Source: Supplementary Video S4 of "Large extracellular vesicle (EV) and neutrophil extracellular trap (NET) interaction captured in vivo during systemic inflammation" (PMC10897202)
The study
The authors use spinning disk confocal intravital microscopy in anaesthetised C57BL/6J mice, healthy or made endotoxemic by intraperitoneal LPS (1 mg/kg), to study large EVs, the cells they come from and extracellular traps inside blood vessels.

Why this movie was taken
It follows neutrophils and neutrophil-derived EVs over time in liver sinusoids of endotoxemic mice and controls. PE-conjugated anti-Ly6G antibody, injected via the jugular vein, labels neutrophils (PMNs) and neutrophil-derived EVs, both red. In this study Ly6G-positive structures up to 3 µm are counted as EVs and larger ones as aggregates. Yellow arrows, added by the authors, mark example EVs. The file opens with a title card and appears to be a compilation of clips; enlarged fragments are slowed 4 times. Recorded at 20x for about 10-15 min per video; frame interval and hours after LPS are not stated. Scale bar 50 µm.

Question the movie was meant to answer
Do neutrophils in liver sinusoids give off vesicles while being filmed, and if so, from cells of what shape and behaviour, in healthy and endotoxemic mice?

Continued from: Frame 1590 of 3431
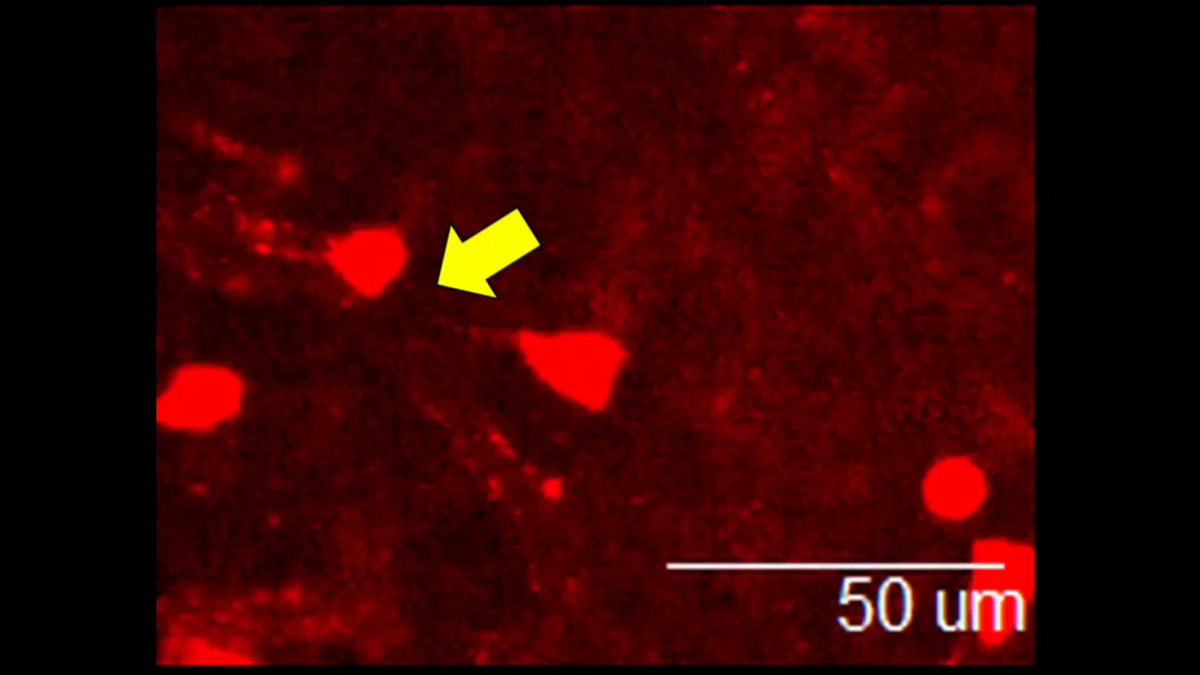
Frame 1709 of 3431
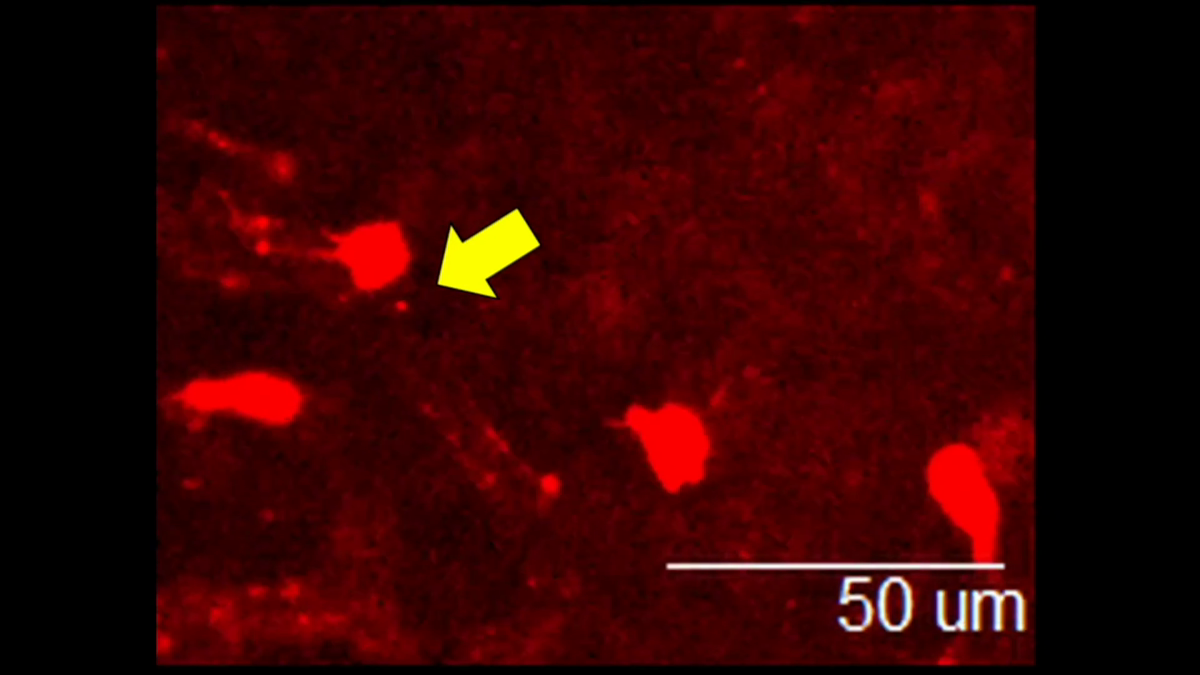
The crawling neutrophil appears to lose the knob at the end of its tail, making it the likely parent of the EV-sized dot beside the arrested cell. As the cell pulls away, its rear strand gathers into a tail ending in a bright knob. The knob then vanishes from the tail tip; at the same moment a dot of about 2 µm appears roughly 10 µm farther back, in line with the tail, at a site that was at background. The dot creeps another 1-2 µm the same way, then holds 2-3 µm from the arrested neutrophil. Probably the tether between knob and cell snapped and the bead was pulled back to its anchor on the wall. The jump itself is not resolved, so budding from the arrested cell, or arrival by flow, remains possible.

The cell goes on for a total of about 18 µm while a new tail stretches, swings and is drawn back to a stub, probably by myosin contraction, without leaving another clear bead. The neighbour behind it elongates to about 19 µm as its front advances, whereas another cell appears only briefly, as expected for rapid transit. Threads now join the arrested cell more clearly to its nearby beads, so some may be tethered processes rather than free EVs.

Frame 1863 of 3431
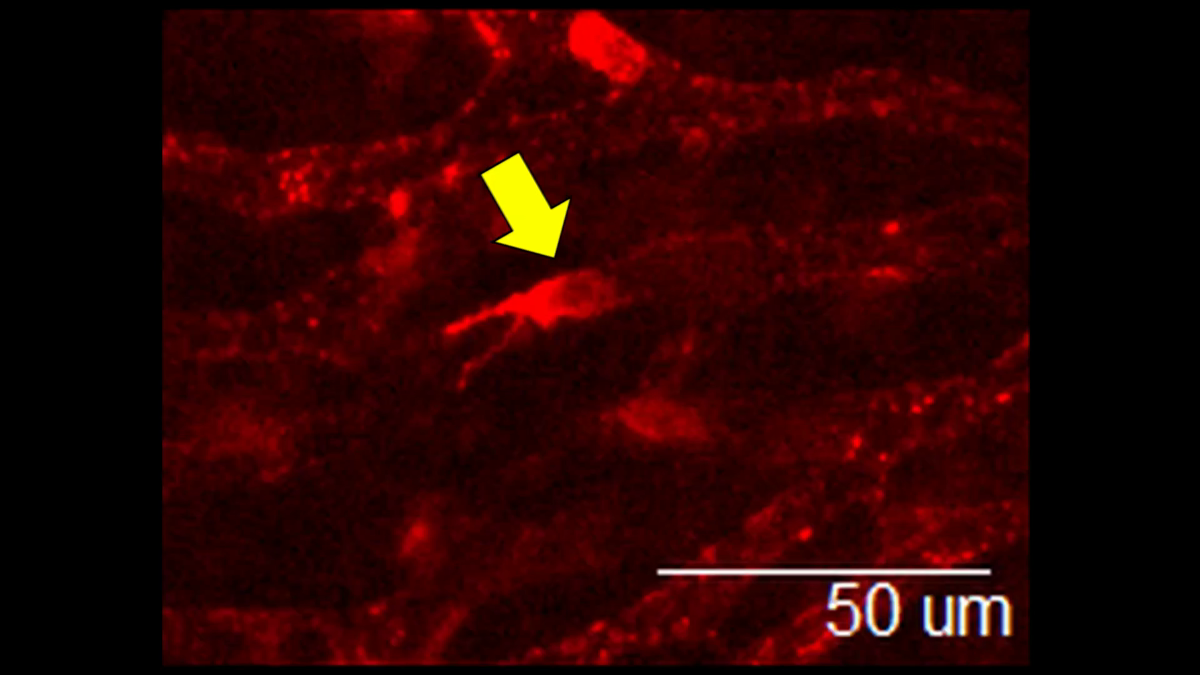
Six hours into endotoxemia, the crawling neutrophil's anchored tail breaks up behind it. The liver still retains a dense neutrophil population: roughly 60-100 Ly6G-positive bodies, depending on how many blurred ones are counted, in a field about 700 µm wide, similar to 2 h. Most shift by less than a cell diameter, so arrest or slow crawling dominates.

The arrowed neutrophil is clearly polarised. Its body advances about 22 µm while the tail stretches out behind, as when the front crawls on but the rear stays stuck. By the end the tail is no longer continuous: a short piece remains at its old tip, with the body well ahead. The whole field dims meanwhile, so threads too faint to see could remain.

The enlargement returns to the start, where the cell already has two rear processes, each about 10-14 µm long, the thinner ending in a slight swelling. These are probably adhesive retraction fibres and both are still attached.

Dotted Ly6G signal now outlines long stretches of sinusoid, which fits accumulated vesicles, though antibody uptake by endothelium and Kupffer cells remains possible.

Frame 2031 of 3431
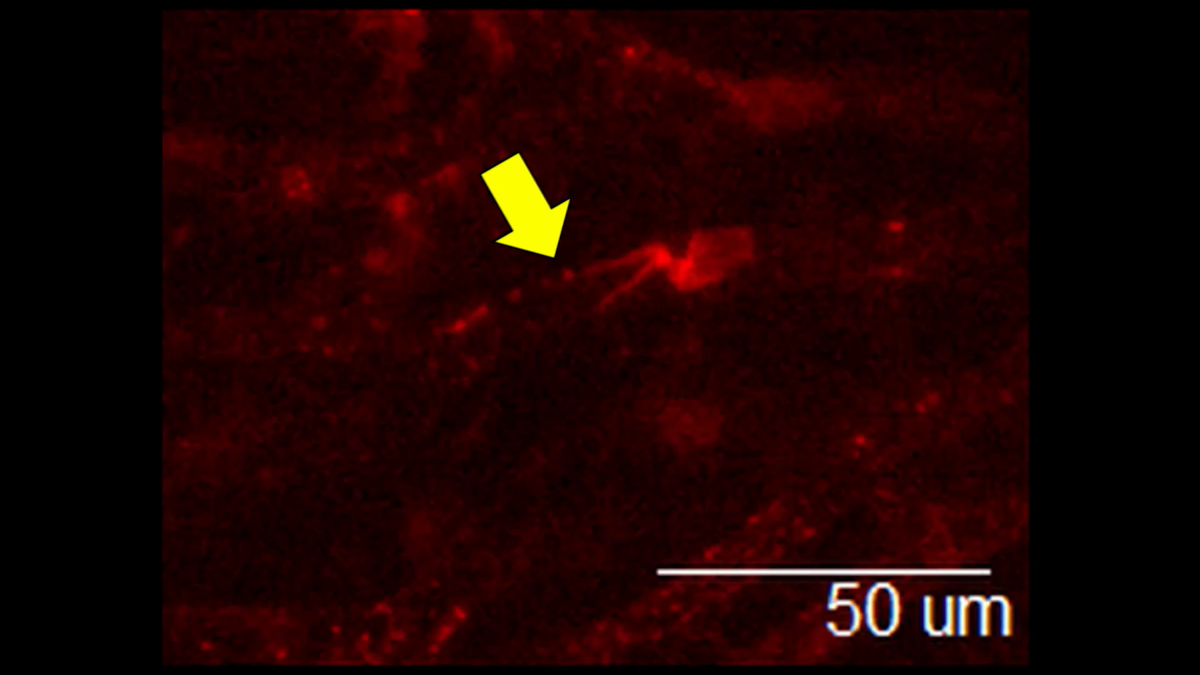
Six hours into endotoxemia, the crawling neutrophil breaks its own tail into fragments, the strongest evidence so far that Ly6G-positive membrane is shed from an identifiable cell. The body advances about 22 µm while both rear tips hold their places on the sinusoidal wall, so the processes stretch to about 25-29 µm. The upper one first becomes beaded along its length, then gaps open. Two dots of about 1-2 µm and a beaded piece about 6 µm long now lie along the cell's former path.

The lower process loses its distal part and becomes a stub about 12 µm long, as expected if a taut fibre snapped and recoiled, leaving only faint dots near its old tip. Both stubs remain attached to the cell. Forward pull against adhesion probably thinned the membrane tubes until they pearled and broke. The whole field dims, so threads too faint to see could still link some beads, but the anchored beads staying behind favour shedding. The dots are EV-sized; the longer piece exceeds 3 µm unless it separates further.

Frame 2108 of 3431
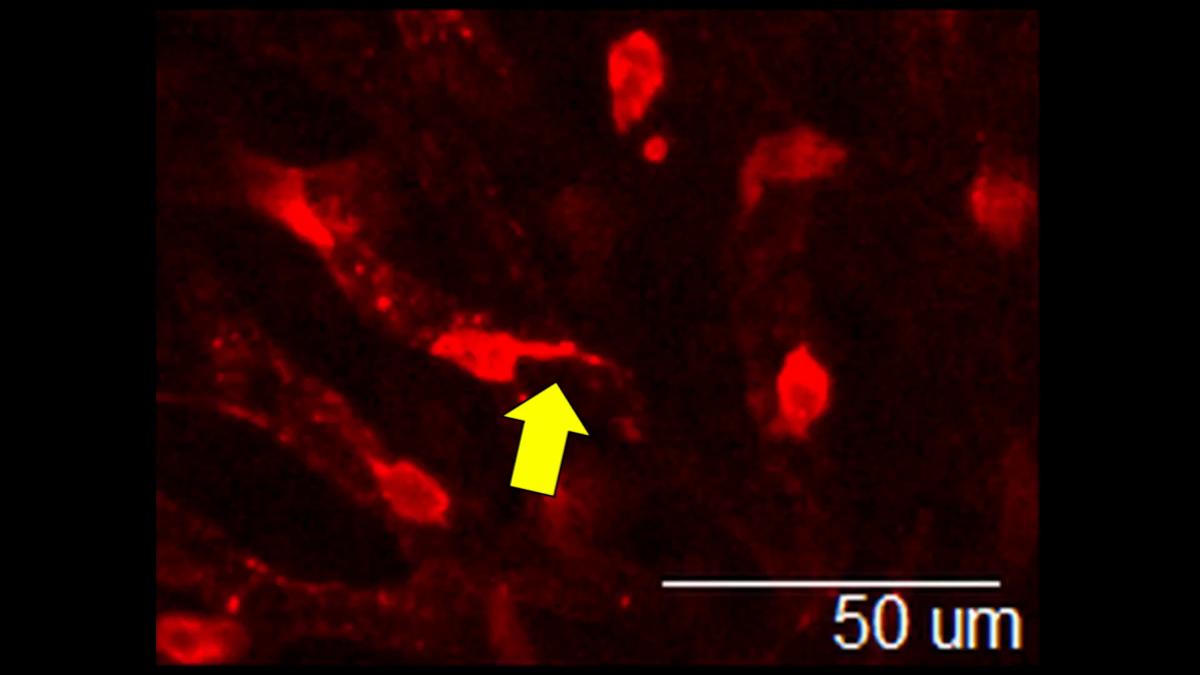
A polarised neutrophil crawls away from its anchored tail and leaves EV-sized Ly6G-positive dots on the sinusoidal wall. This is a new, crowded view with no new title since the 6 h one, so it probably belongs to 6 h of endotoxemia; roughly 70-100 Ly6G-positive bodies occupy some 700 µm. The arrowed cell's knobbed tail first reaches to the arrow; the body then withdraws along the sinusoid and dots stay at the old tail tip, with a widening gap. Another neutrophil appears abruptly beyond them, perhaps delivered by flow.

Most cells barely move, but another advances about 14 µm while its tail tip first holds its place, stretching the tail to over 20 µm. That tip then creeps a few micrometres forward without visibly breaking, so rear adhesion can also yield slowly and shed nothing resolvable. A bright cluster shortens from about 30 to 20 µm and stays put, probably several neutrophils packing together.

The enlargement returns to the start. The arrowed neutrophil carries its knobbed process, about 15 µm long and still attached, with faint dots beyond it. Near another cell's point sits a round body about 4 µm wide, above the EV limit. That cell next appears to move toward it, so it probably lies ahead of the cell.

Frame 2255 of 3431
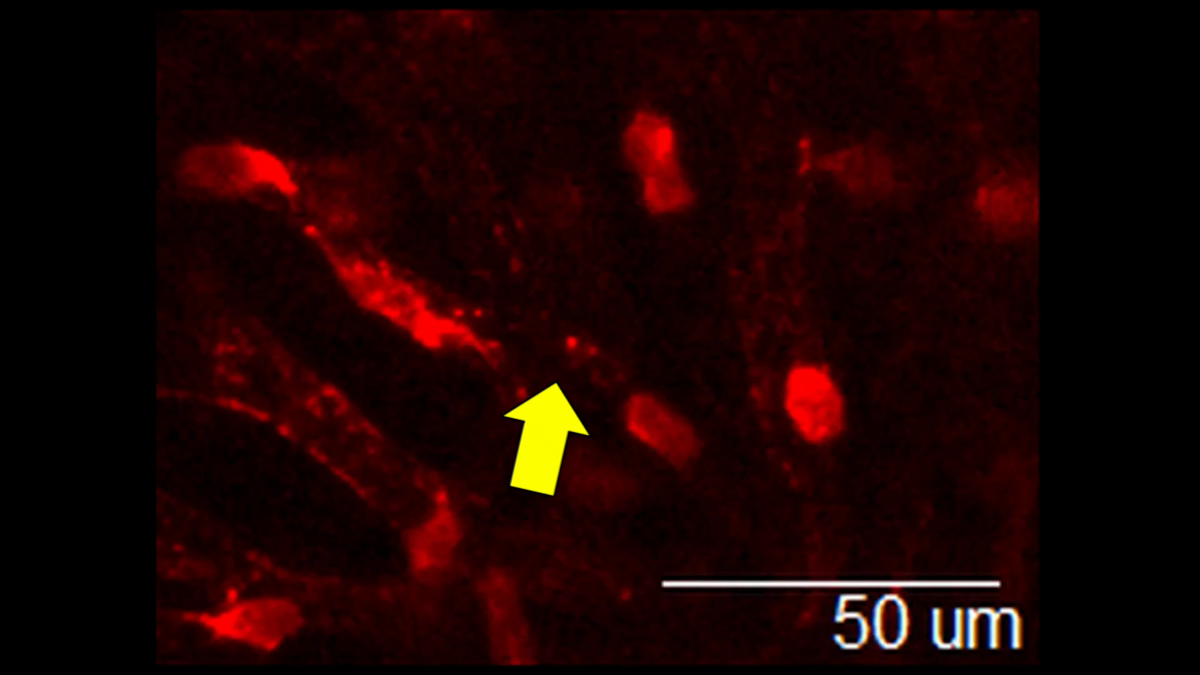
The crawling neutrophil gives up the end of its tail, one of the cleanest separations so far of Ly6G-positive membrane from an identifiable parent. The cell crawls roughly 10 µm away from the arrow while its tail tip stays fixed to the sinusoidal wall, so the tail thins into a curved thread. The thread then abruptly comes free, swings straight and shortens, leaving two dots of about 1.5 µm where the terminal knob and the bead beyond it had been. The gap widens from about 6 to 12 µm while the dots hold still. Adhesion probably held the tip until traction severed the tether, and the remaining tail retracted. The outer bead may already have been separate.

Dots beside the body were present before it passed, so they are not clearly new. The 4 µm round body disappears as the nearby neutrophil reaches it, which supports its lying ahead; contact, uptake or a rejoining protrusion could explain this. Another neutrophil appears suddenly beyond the dots, perhaps delivered by flow.

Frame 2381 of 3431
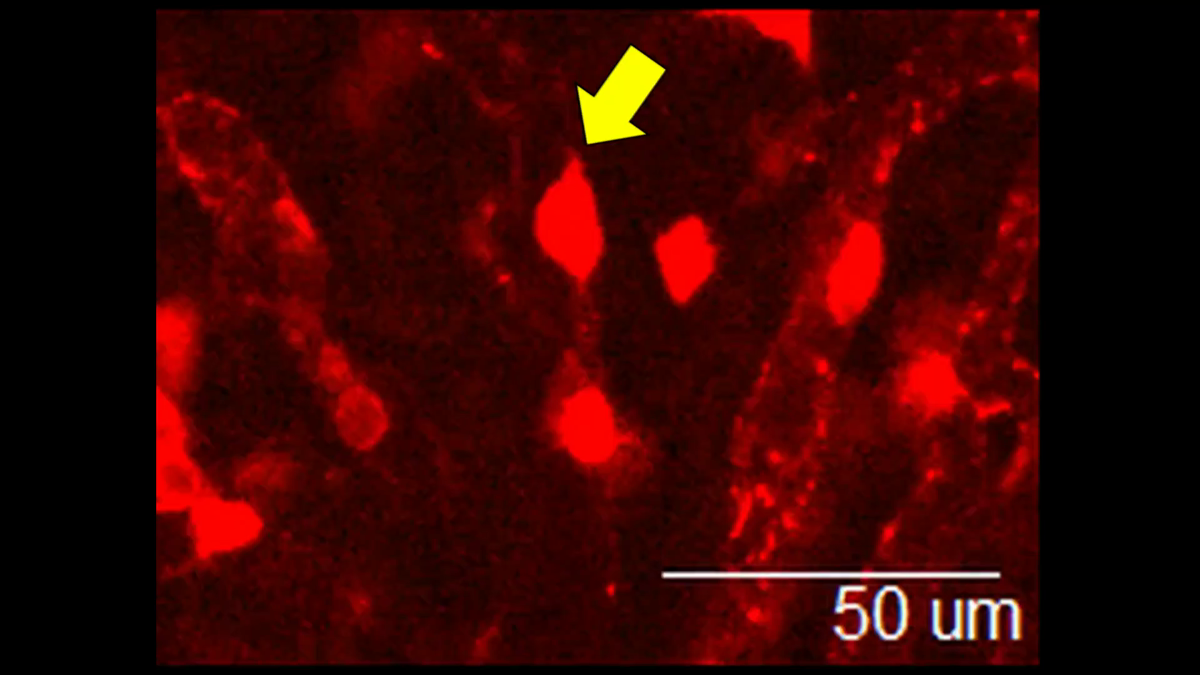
The neutrophil crawls away from its pointed end, which is therefore its rear, and leaves membrane behind. This is another crowded view with no new title since the 6 h one, so it probably belongs to 6 h of endotoxemia. The outline first broadens sideways, then resolves into two bodies: a second, dimmer cell emerges beside the starting point, while the arrowed cell advances almost 20 µm. A thin strand and then faint dots stay near the old rear tip and may be shed membrane, though the dimmer cell means some of the material there need not come from the arrowed cell.

The arrowed cell then reaches the neutrophil ahead, forming a long, touching pair with a tail of about 15 µm. The tail still points back along the path as the pair compacts, probably because traction pulls against a stuck rear; the authors' arrow moves to this thread. The tail later shortens and the tissue between it and the dim cell shows only faint signal.

The enlargement returns to the start: the neutrophil is spindle-shaped, about 20 µm long including its short rear point. Beaded Ly6G signal already spans the gap ahead, so beads there cannot be counted as new. Scission is not yet resolved.

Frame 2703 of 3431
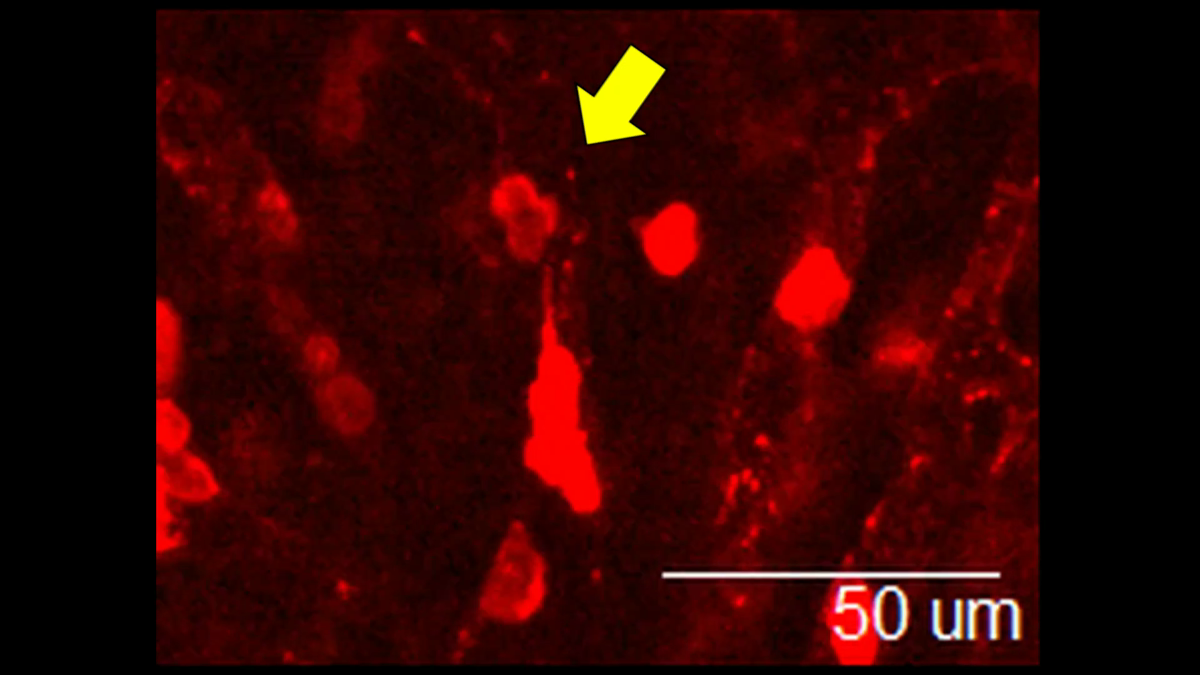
The neutrophil crawls away from its anchored tail tip and leaves an EV-sized bead of Ly6G-positive membrane behind, another well-supported shedding event. This slowed view replays the earlier departure. A thin thread first joins the cell to a bead of about 1-1.5 µm near its original rear tip. The body advances steadily by nearly 20 µm while the bead barely moves, so the thread stretches, slants and fades. The remaining tail then realigns behind the body, ending about 14 µm short of the bead. Traction against a stuck rear probably severed the tether, although a thread too faint to see could remain.

The bead was already on this thread before the dim, rim-labelled cell emerged beside it, which resolves my earlier doubt: that cell is an unlikely source. Dots nearer the tail tip are less certain, because beaded signal already lay along this path.

The body finally meets the neutrophil ahead, so the long outline is probably two cells in contact rather than one stretched cell. A second dim neutrophil emerges beyond that cell and moves onward, possibly from a deeper plane.

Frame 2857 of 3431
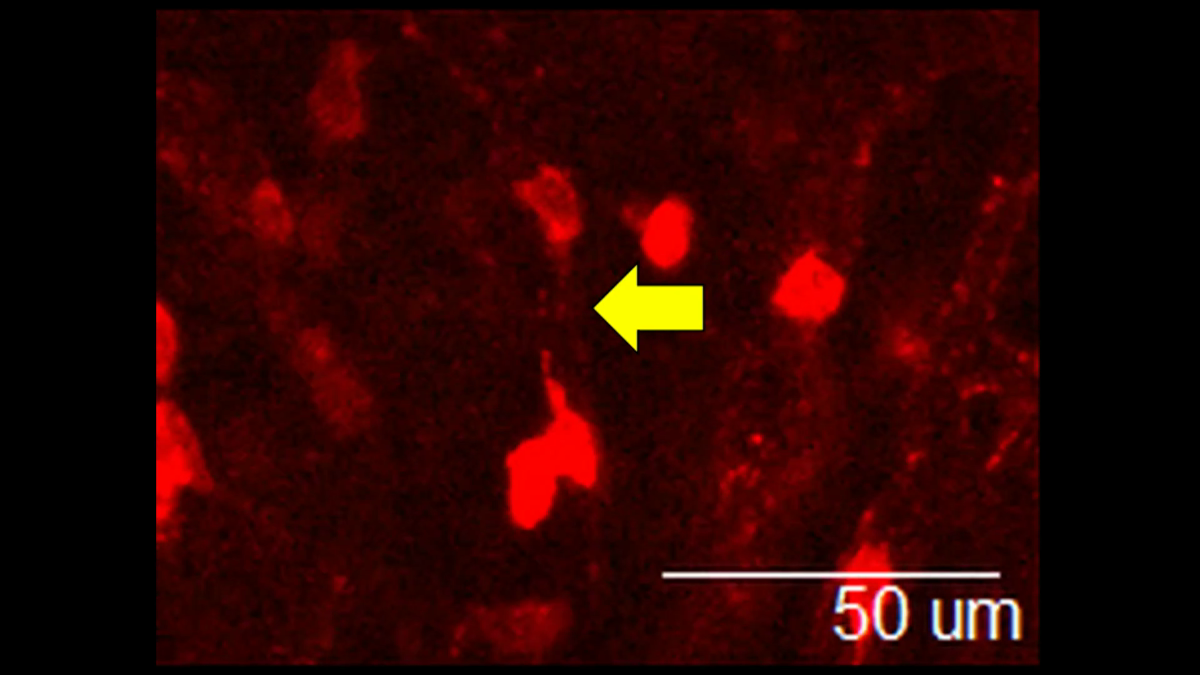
The neutrophil sheds a second piece of membrane, this time from the end of its shortening tail. The cell's front gains only about 2 µm while the tail tip is drawn forward by roughly 9 µm, as expected when the rear contracts behind a nearly stalled front. The tip then narrows into a short thread; its end stays in place as a dot of about 1-1.5 µm while the tail pulls back, abruptly opening a gap near 4 µm that persists. Adhesion probably held the tip until the thread snapped. The dot fades as the surrounding signal dims, so focus drift or bleaching may hide it or a thin tether.

The dim neutrophil behind spreads until it touches the first shed bead, which is then no longer seen separately, and next extends along the tailed cell's path. Capture or displacement of the bead is possible, but uptake is unproven.

The front mass becomes two-lobed, with the tail on one lobe, which fits the two neutrophils that met earlier and remain in contact.

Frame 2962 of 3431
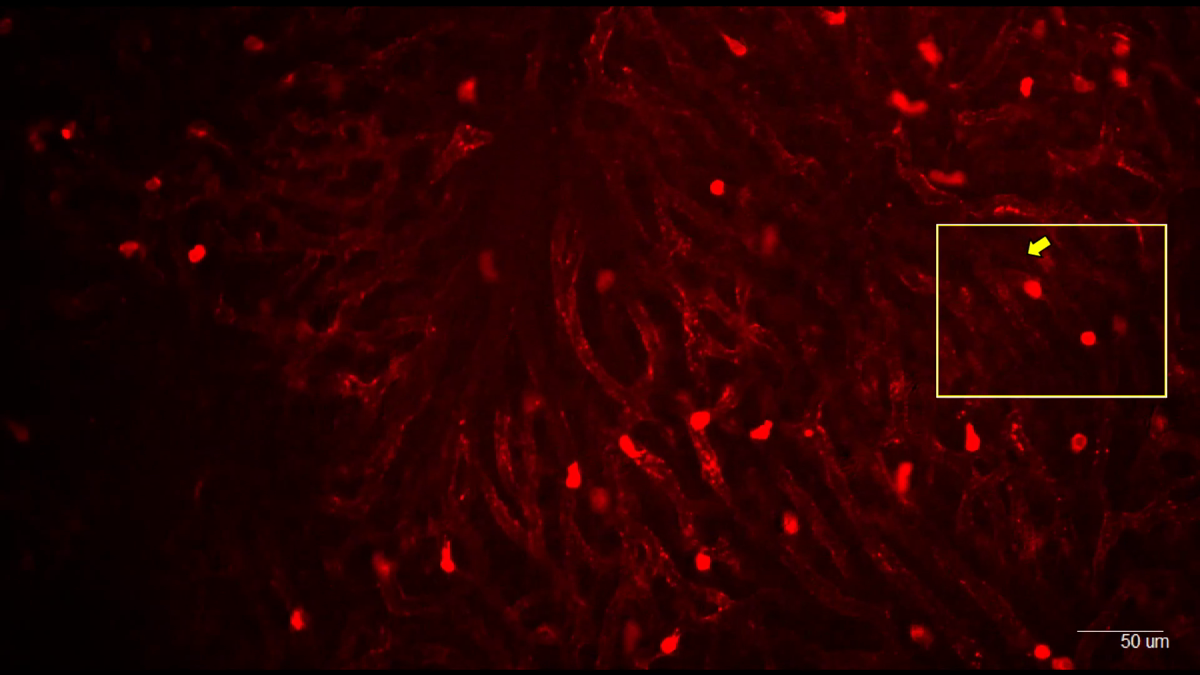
A day into endotoxemia, as the new title states 24 h, the liver sinusoids hold fewer neutrophils than at 2 or 6 h but more than at 0 h: roughly 30-50 Ly6G-positive bodies, some blurred, across nearly 700 µm. Retention has probably weakened, through release, death or clearance of the cells, although this is one field and another animal or part of the lobule could differ. Many of the cells still in focus are oval or elongated, much as at 2 and 6 h, so those that remain do not look reset to the round healthy state; the ones near the arrow are compact. One still view cannot separate arrested from crawling cells.

Ly6G dots line long stretches of sinusoid and pack densely into segments beside two neutrophils. Accumulated EVs fit, but so does antibody uptake by endothelium or Kupffer cells, and none can be traced to a parent here.

The neutrophil nearest the arrow is about 10 µm across and tailless. The tip points some 20 µm away, to a spot with no resolved vesicle, perhaps marking where something will happen. No release is seen.

